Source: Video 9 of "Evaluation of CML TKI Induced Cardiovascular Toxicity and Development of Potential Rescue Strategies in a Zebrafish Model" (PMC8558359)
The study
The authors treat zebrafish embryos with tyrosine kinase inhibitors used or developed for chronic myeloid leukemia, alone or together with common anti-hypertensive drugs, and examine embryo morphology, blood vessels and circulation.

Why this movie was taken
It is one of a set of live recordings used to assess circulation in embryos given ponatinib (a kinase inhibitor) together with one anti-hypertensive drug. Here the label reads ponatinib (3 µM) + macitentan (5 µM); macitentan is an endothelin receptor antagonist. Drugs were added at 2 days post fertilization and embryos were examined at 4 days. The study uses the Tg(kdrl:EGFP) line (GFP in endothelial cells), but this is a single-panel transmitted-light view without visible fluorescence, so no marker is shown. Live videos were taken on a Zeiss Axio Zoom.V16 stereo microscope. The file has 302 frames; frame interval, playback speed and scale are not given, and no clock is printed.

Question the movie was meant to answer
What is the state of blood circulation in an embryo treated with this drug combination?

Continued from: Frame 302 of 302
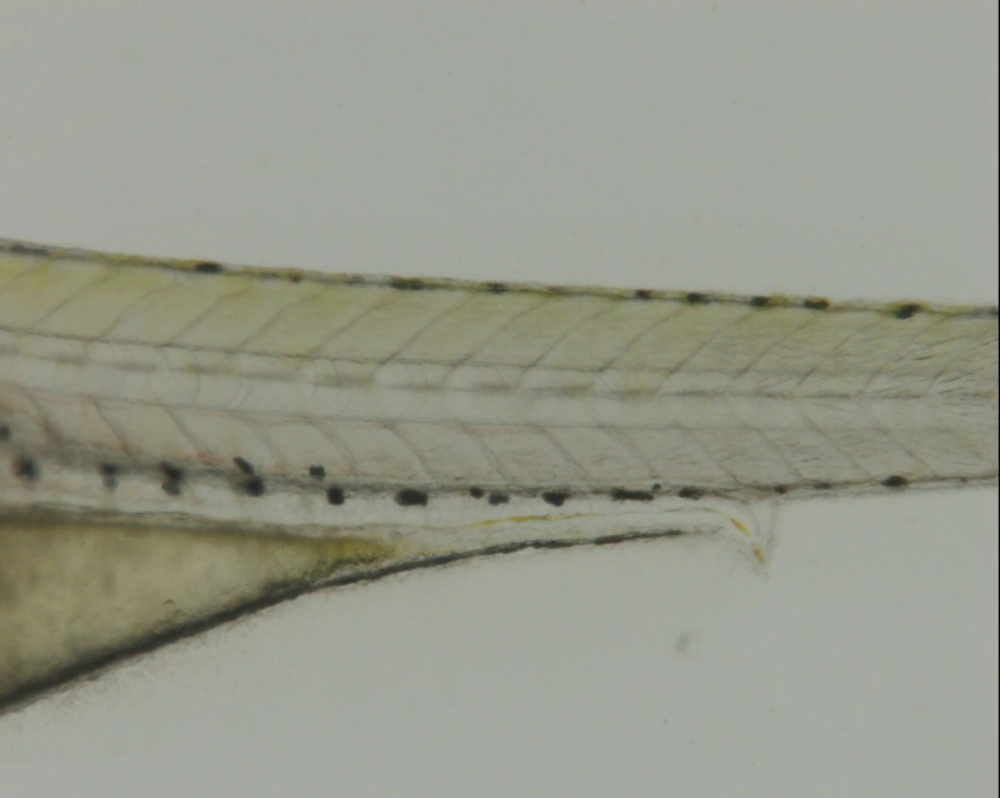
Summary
In a zebrafish embryo the heart drives red cells tailward through the dorsal aorta, partly through intersegmental vessels, and back through the cardinal vein. In this 4-day embryo, given ponatinib plus macitentan, no red cells moved along any of these vessels from frame 1 to frame 302; real time is unknown. Haemoglobin tint, probably a few red cells, stayed in fixed patches along the anterior cardinal vein and lower somite boundaries, with a faint trace under the notochord and little toward the vent (frames 1, 134, 302). The cells therefore look stranded. The myotomes and notochord kept their form, consistent with oxygen supply by diffusion. The posterior gut still moved: its contents crept headward by about a sixth of a myotome length until about frame 134, slipped partly back until about frame 210, then settled, while the vent plug stayed put. Ponatinib could weaken the heart or injure vessels; this view cannot say which occurred.

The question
Red-cell circulation in this stretch of trunk is arrested, as far as transmitted light can show. Checked frame by frame, the aorta and cardinal vein vary no more than the surrounding muscle, whereas in the study's vehicle-treated embryo both axial vessels stream throughout and many intersegmental vessels carry cells. Plasma flow without cells, or a few very faint cells, cannot be excluded. The companion embryo given ponatinib alone also shows no flow, while those given ponatinib with azilsartan or valsartan have streaming axial vessels, and one given benazepril has flow only in the anterior part of the field. Macitentan therefore gave no visible rescue, but this compares one embryo per treatment. Whether heart or vessels failed remains open; in another study ponatinib weakened the heart and stopped trunk flow without visible clots [PMC9570146].

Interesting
First, the haemoglobin tint lies in separate, unmoving patches in the anterior trunk and fades toward the vent. Red cells may have been trapped upstream of narrowed or collapsed vein, or pumping may have failed while they were there. I am confident they do not move, unsure of the cause. Labelling red cells with gata1:DsRed in the kdrl:EGFP line, while filming the heart, would test this.

Second, the yolk is much deeper than in the vehicle-treated embryo at the same distance from the vent, and is similarly deep with ponatinib alone. Poor circulation could slow the export of yolk nutrients, or ponatinib could affect the yolk cell directly. I am moderately sure of the difference, with one embryo each; yolk area and neutral-lipid staining in matched siblings, including embryos lacking a heartbeat, would help.

Third, the gut contents moved headward and then partly back without trunk blood flow. Gut smooth muscle probably contracts on locally available oxygen; in older, fed larvae, contraction waves also run headward [PMC8821699]. A passive shift caused by movement farther forward is possible. I am confident of the motion, unsure of its driver. Calcium imaging of gut muscle in embryos with and without a heartbeat would test this.

